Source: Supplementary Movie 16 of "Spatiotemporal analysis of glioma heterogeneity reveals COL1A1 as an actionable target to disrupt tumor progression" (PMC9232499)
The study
The authors examine how tumour cells are arranged and move inside high grade gliomas, using tissue sections, brain slice explants and imaging in living mice, and test what the collagen gene Col1a1 does there.

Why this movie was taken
It is one of three two-photon movies (14-16) of NPA gliomas (NRAS-G12V, shP53, shAtrx; Col1a1 not knocked down) in living mice, made to complement the explant movies. GFP-positive NPA cells (green) were implanted in the cortex of mT/mG mice, whose own cells carry membrane tdTomato (red, normal brain tissue; the paper also identifies blood vessels as tdTomato-positive). Imaging was through a cranial window, about one to two weeks after implantation, at a single plane more than 100 µm below the brain surface. Single panel; one frame every 5 min, 120 frames; no clock printed. Scale bar 100 µm. The files do not say whether this field is tumour core or border, nor its exact depth.

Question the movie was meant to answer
How do glioma cells move in the living brain, and is there any order in their directions or shapes?

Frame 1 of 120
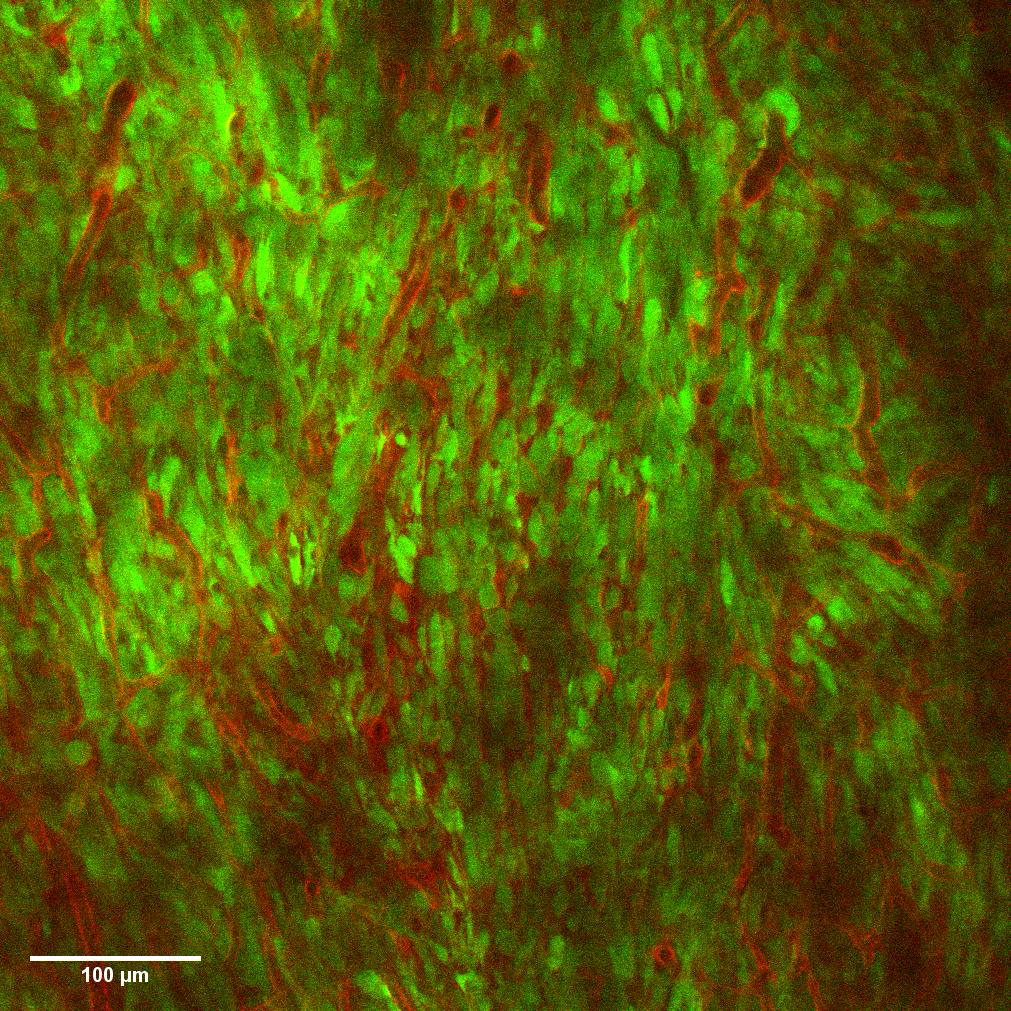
This is a high grade glioma growing in living, perfused cortex. GFP marks the implanted NPA cells, in which NRAS-G12V drives growth signalling while p53 and Atrx are knocked down. Membrane tdTomato marks host cells, including vessel walls, which appear here as branching tubes around dark lumens. Glioma cells generally move by extending a leading process, gripping neighbours, matrix or vessel surfaces, and pulling the cell body forward with actomyosin. In a packed tumour, crowding and shared tracks can align cells, and Col1a1 is intact here, so these cells can probably add collagen to their surroundings.

The tumour already dominates this plane: GFP-positive cells pack most of the space between host vessels, with fewer toward one side, where tumour may thin or signal may simply be lost. Many cells are spindle-shaped and share one long axis across hundreds of micrometres, roughly parallel to several vessels. Order is incomplete, because rounder cells sit among the spindles and a group beside an oblique vessel follows a tilted axis, which also argues against the alignment being only motion smear.

Shape gives an axis, not a heading. The time series must show whether aligned cells travel together, pass in opposite directions, or stay put.

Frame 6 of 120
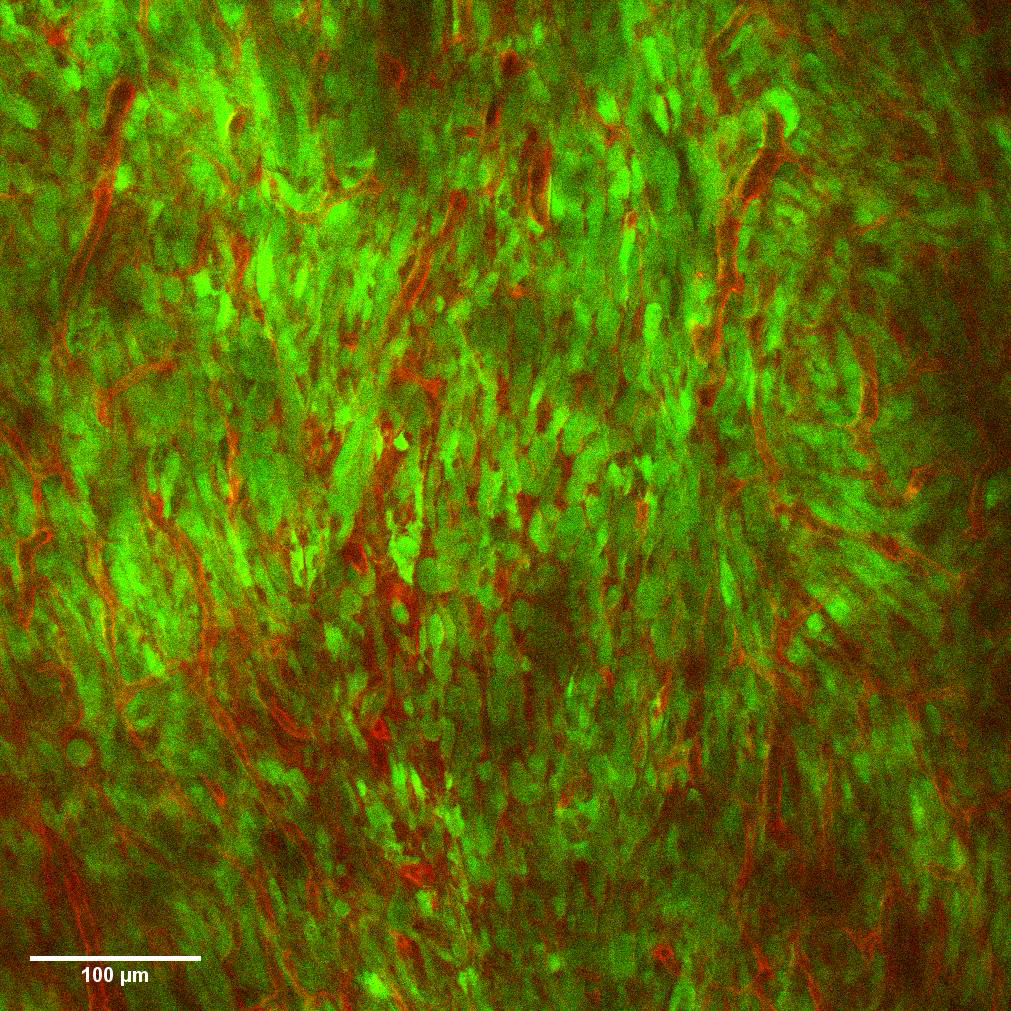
Over these 25 minutes the tumour keeps its architecture, and no group of glioma cells makes a clear shared advance. The spindles in the centre hold their common axis, and several recognisable cells stay beside the same landmarks: the cell capping a vessel end, a slender spindle in the central tract and an isolated round cell near the tumour's sparser flank. Cells this tightly packed probably have to wait for neighbours to yield, so any net travel is slow, perhaps less than a cell length here. Persistent shape also suggests that alignment is a stable tissue property, maintained by crowding, adhesion or matrix, though this interval cannot separate them.

Several vessels lengthen or lose their open lumens in the section, which fits a slight change in depth, so cells appearing or fading nearby are not evidence of migration. This section shows the tilted group more clearly: its cells fan obliquely away from the main axis beside host vessels, so order is regional, with neighbouring domains pointing differently.

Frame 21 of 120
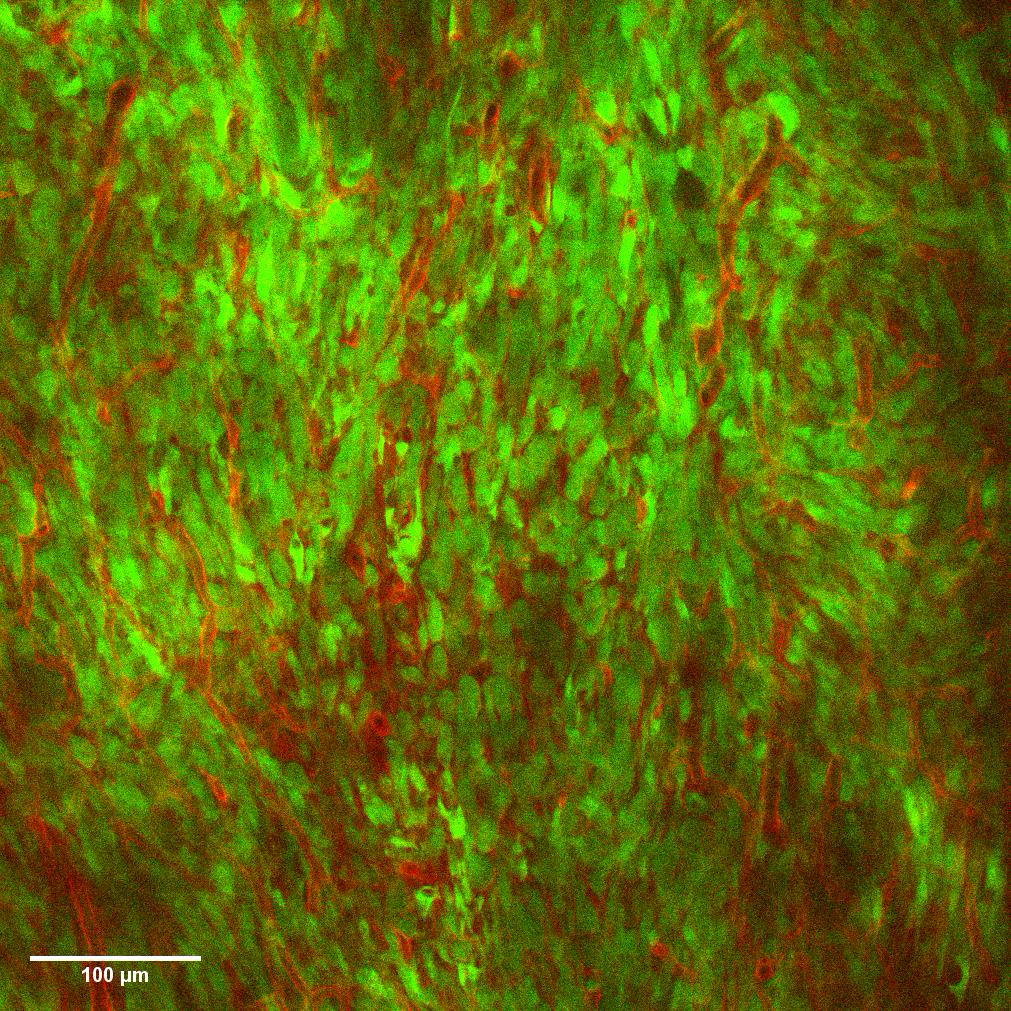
Over these 75 minutes the tumour keeps its regional order. The central spindles hold their long axis and the oblique fan persists, even though the vessels beside it have largely left the section. That weakens the idea that each cell simply copies the nearest vessel wall. Neighbour contacts, matrix or vessels just out of plane could still guide it.

Several bright cells, including the vessel-capping cell and a spindle near the large branching vessel, barely move relative to vessels, while fainter cells between them change outline and neighbours. This fits local rearrangement in a crowded tissue, but vessels elsewhere open their lumens as focus shifts, so some of that exchange is probably not migration. No stream with a shared heading is evident.

Beside that branching vessel, a dark slit gradually becomes a rounded gap about 20 µm wide. Without a clear tdTomato rim it does not look like a vessel lumen; it may be a fluid space or an unlabelled cell entering the plane.

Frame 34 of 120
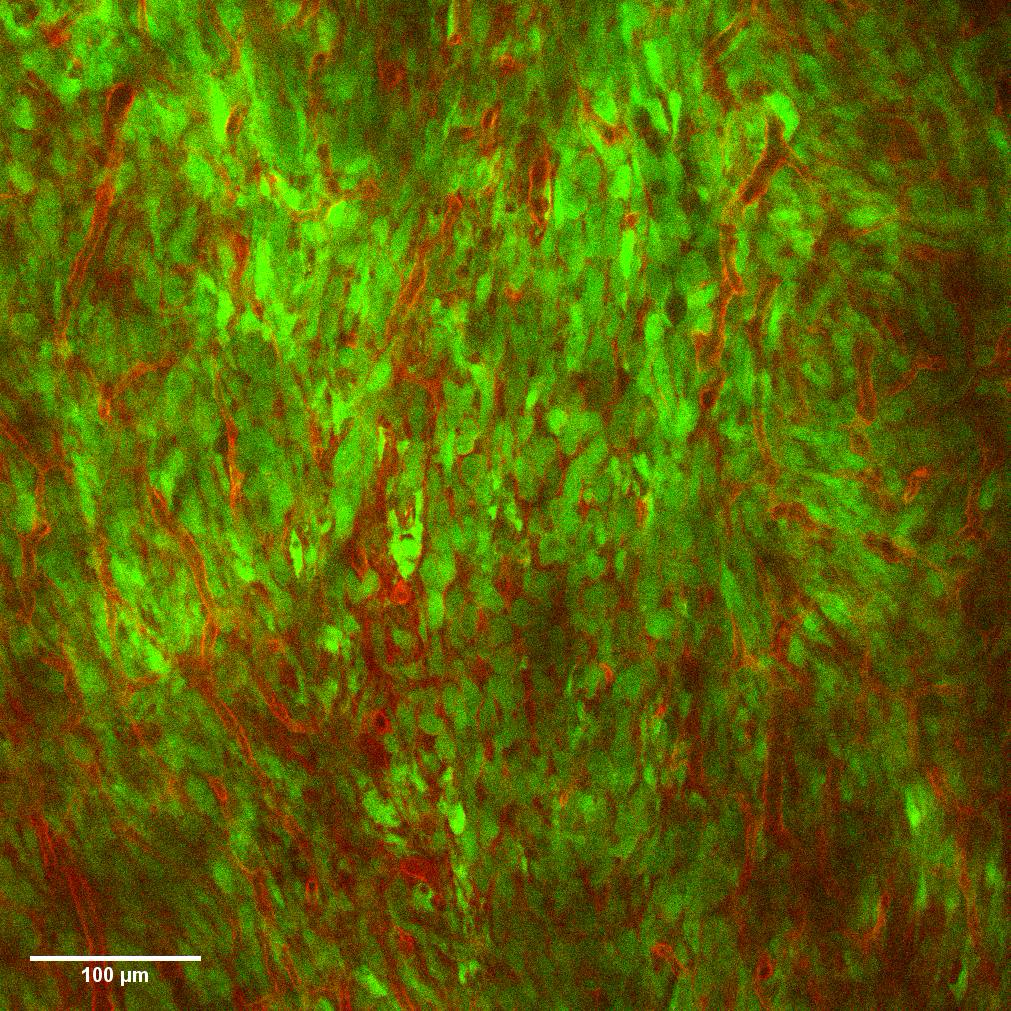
The glioma keeps its regional order over these 65 minutes, while the packing within it proves changeable. The rounded gap beside the large branching vessel persists for about half an hour, then shrinks and breaks up over roughly 15 minutes, and GFP-positive cells occupy its place. Meanwhile a dark slit farther along the same tract condenses into a compact oval roughly 20 µm long, and another dark spot appears on the other side of the original gap. Such turnover argues against a fixed lumen. These could be fluid pockets that neighbouring cells open and close, or unlabelled cells crossing the plane; no continuous path links them, so I would not call them one moving cell.

The bright multi-pronged cell in the centre and the vessel-capping cell stay put. Nearby spindles dim and fainter neighbours change outline without a shared heading. In the oblique fan, vessel segments reappear as focus shifts, so vessels do lie close to those tilted cells, and guidance by them remains possible.

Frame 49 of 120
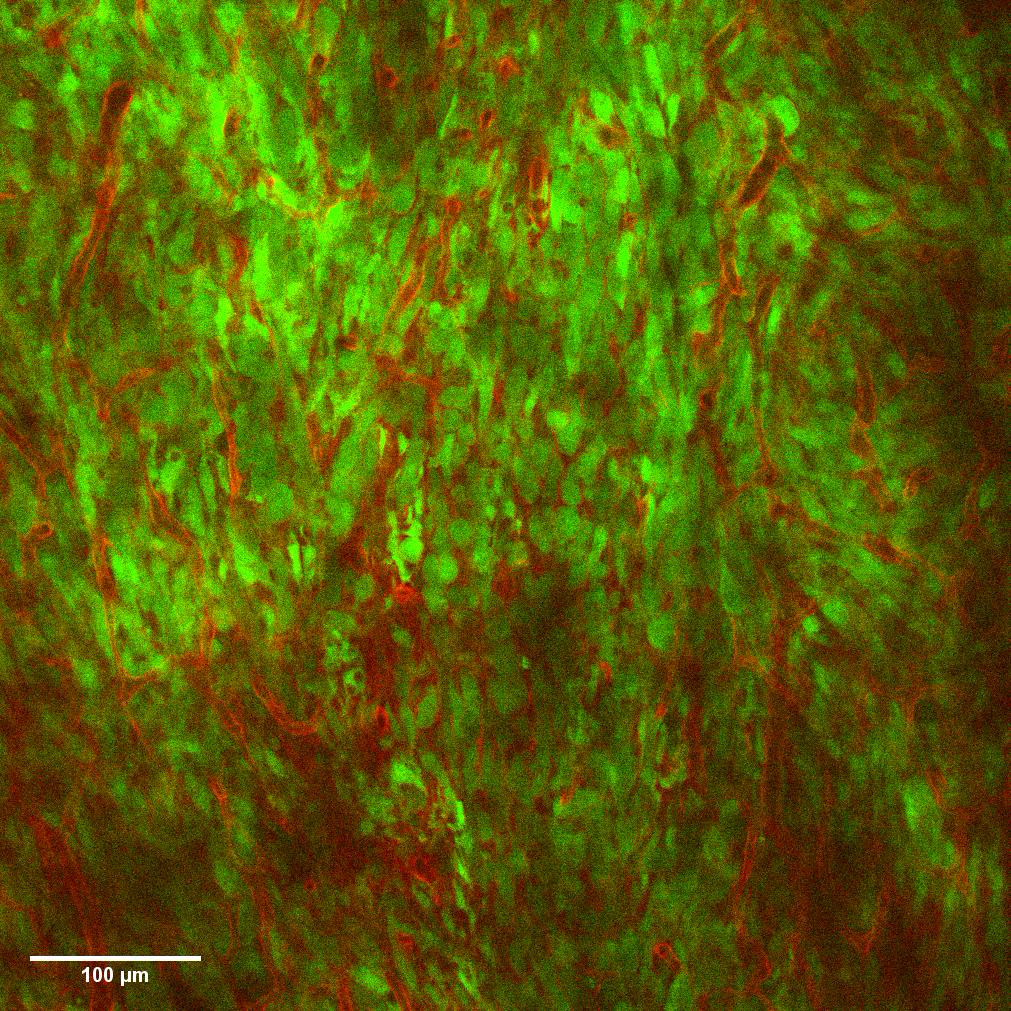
Within a stable regional framework, the glioma keeps remodelling cell by cell, again with no stream sharing a heading. The compact dark oval in the right-hand tract shrinks and blurs out within roughly half an hour, and GFP-positive cells take its place. Farther up, where the first rounded gap opened and closed, a narrow dark slit about 20 µm long again lies between the cells, much as at the start. A cleft that swells and then narrows in one place fits fluid held between cells rather better than an unlabelled cell passing through, although changing depth could contribute.

Shape changes without clear travel. Beside the central T-shaped vessel junction, a curved, elongated profile gives way within about 15 minutes to a stack of rounded cells that then persists. Nearby, a bright round cell holds position throughout and does not visibly divide, so roundness here need not mean mitosis; it may be a resting shape or a spindle cut across. The vessel-capping cell becomes more compact at its anchorage.

New vessel segments appear in the centre and right, so depth is still drifting and could contribute to the apparent rounding.

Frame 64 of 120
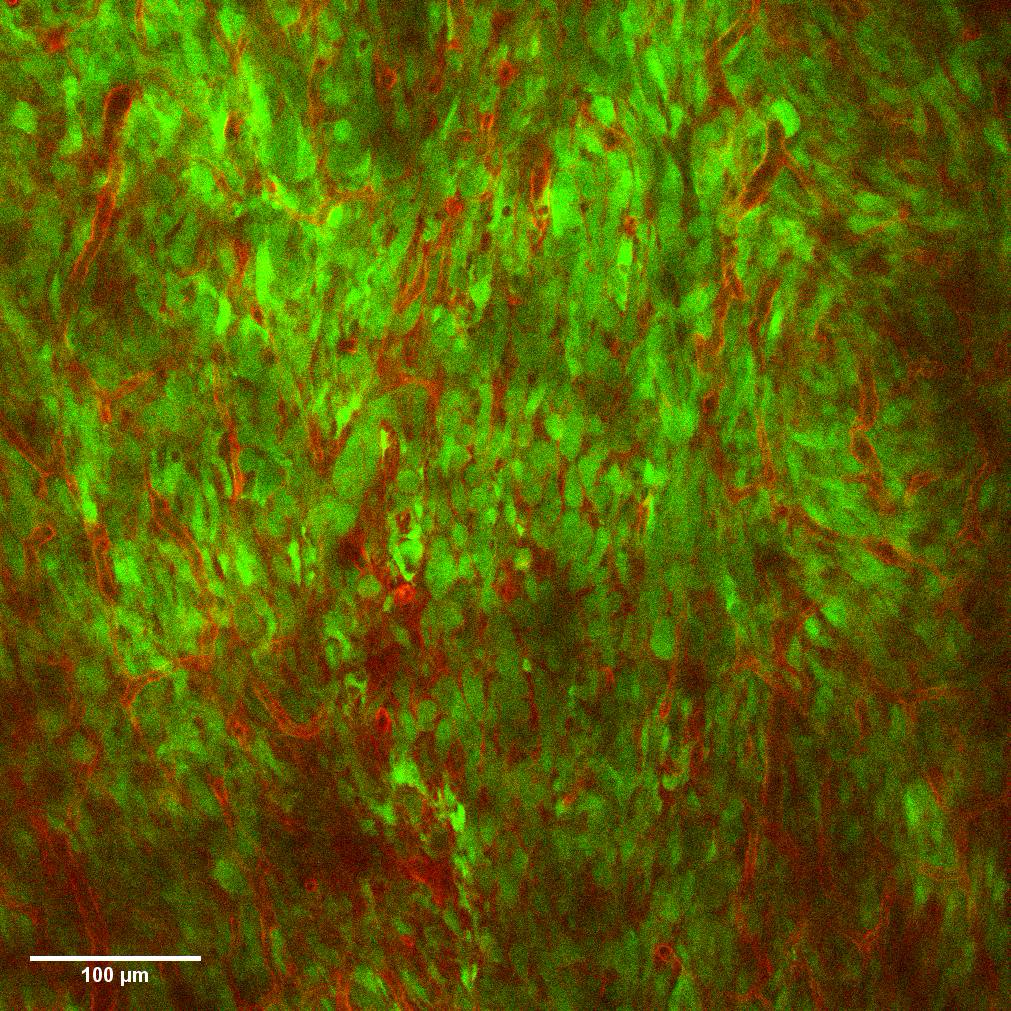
The glioma mostly holds its order over these 75 minutes, and the main host vessels stay similar, so local changes here are less easily blamed on depth drift. The vessel-capping cell remains anchored, the oblique fan keeps its tilt, and a bright, pointed spindle in the upper central tract stays in place although its outline alters. Alignment again persists without shared travel.

Remodelling is clearest beside the host-rich patch in the centre, in the bright multi-pronged group. Its GFP-positive arms have flanked a partly tdTomato-positive core, above a bright rounded body, since the early frames. Now a dark rim opens between that body and the shell around it, so the two look like separate cells. One tumour cell may be wrapping another, with a host cell or small vessel caught above it, or an enclosed cell may be shrinking; one plane cannot distinguish these.

A large, smooth elongated profile beside the adjacent vessel becomes more distinct but does not travel. Farther up, a short, upright GFP-positive profile becomes a round cell within about 20 minutes and then stays, so it probably rounded up in place rather than migrated there, though a changing section could look the same.

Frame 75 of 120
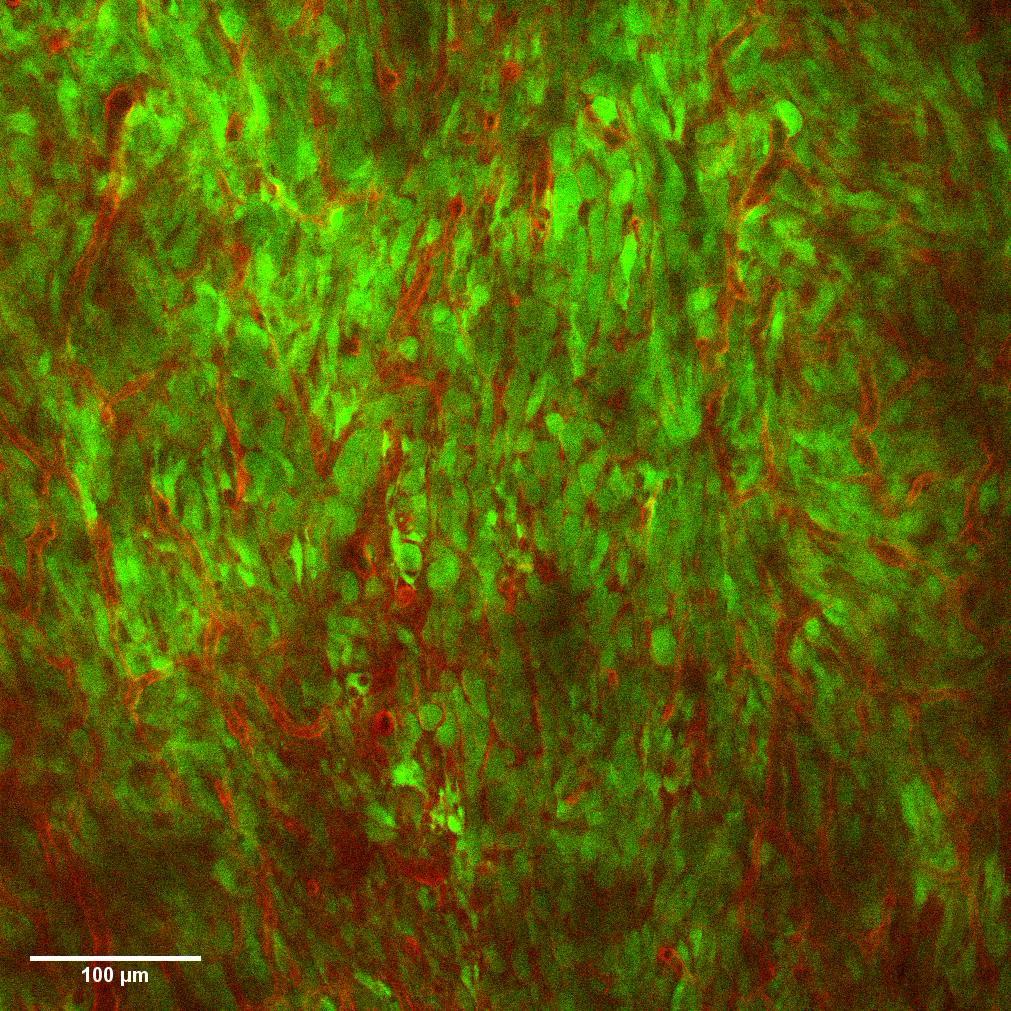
The glioma still holds its regional axes, with individual cells changing shape rather than any stream advancing. The vessel-capping cell and the bright pointed spindle in the upper central tract remain in place, so alignment outlasts another 55 minutes without shared travel. The round cell that appeared farther up fades within about 30 minutes, without visible daughters.

Remodelling is again clearest along the host-rich central strip. In the ring, the dark rim along the lower edge of the enclosed GFP-positive body widens, while the partly tdTomato-positive core persists above it. Farther down, a crescent-shaped GFP-positive profile still caps a round, GFP-poor body, a bright cluster looks foamier, and just below the tdTomato-rich strip a small GFP-positive cell resolves into a ring around a dark hole. Holes in several neighbours make vacuolation, from stress or engulfment, more plausible, although cells wrapped around unlabelled neighbours could look the same.

Beside the T-shaped vessel junction, a round GFP-positive cell becomes distinct only in the last 10 to 20 minutes, without a visible approach or parent division. It probably rounded up or entered the plane, since nearby vessel lumens also change slightly in section.

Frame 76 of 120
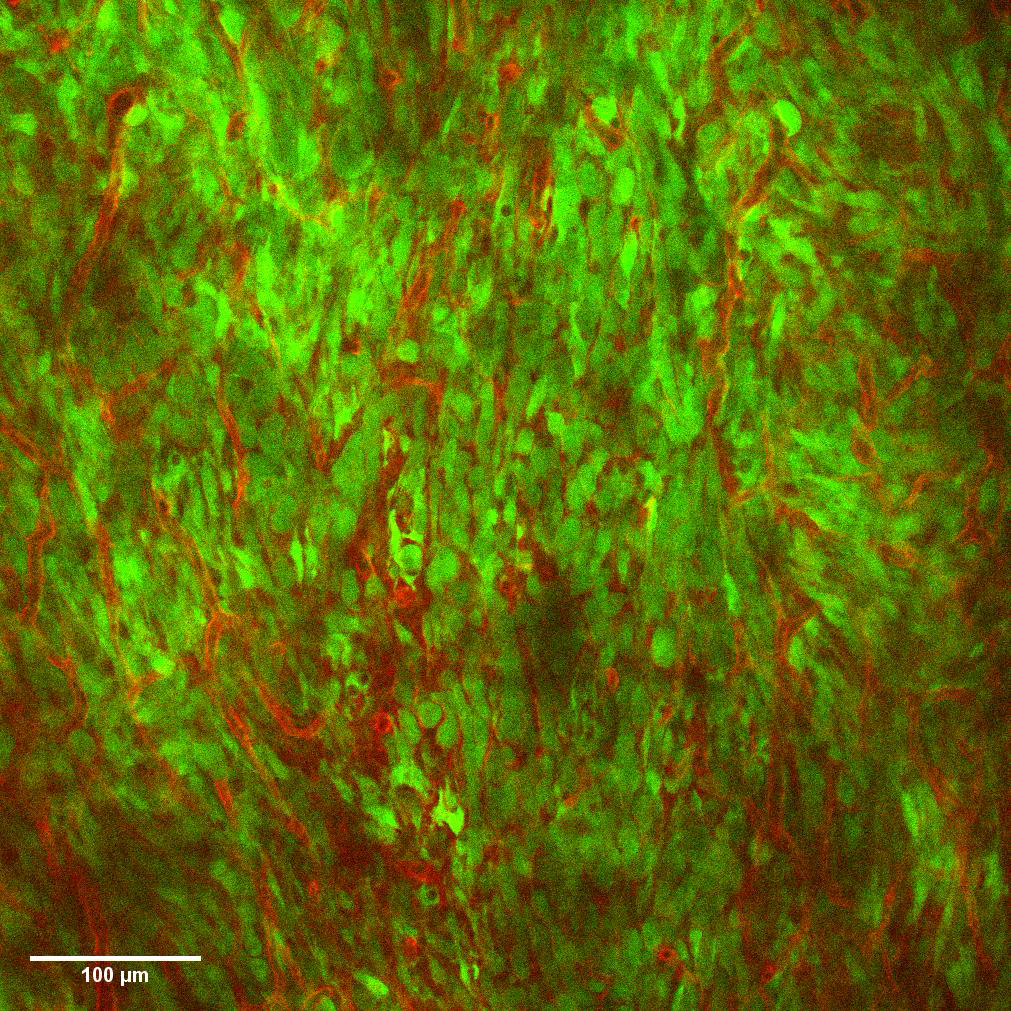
Across this single five-minute step, the glioma is probably being sampled at a slightly different depth rather than reorganising. Vessel profiles change across the whole field at once, both reporters brighten together (GFP by about 15%), and the host vessel beside the right-hand tract joins into a nearly continuous tube, too widespread and abrupt for migration or vessel growth.

The shift is still informative. The central spindles keep their axis and the oblique fan its tilt, now with slender cells more clearly resolved, so regional order extends at least a little through depth. The vessel-capping cell and the pointed spindle stay at their landmarks, and a round GFP-positive cell is now distinct beside another vessel's end. A small round cell in the central tract looks slightly more angular, a change that the new section alone could produce.

The ring and its inner body persist, but the foamy cluster now appears as a more solid, angular cell and the crescent's holes are less distinct. The small hollow cell below the tdTomato-rich strip is clearer, so vacuolation may be local, but my case for it being widespread weakens.

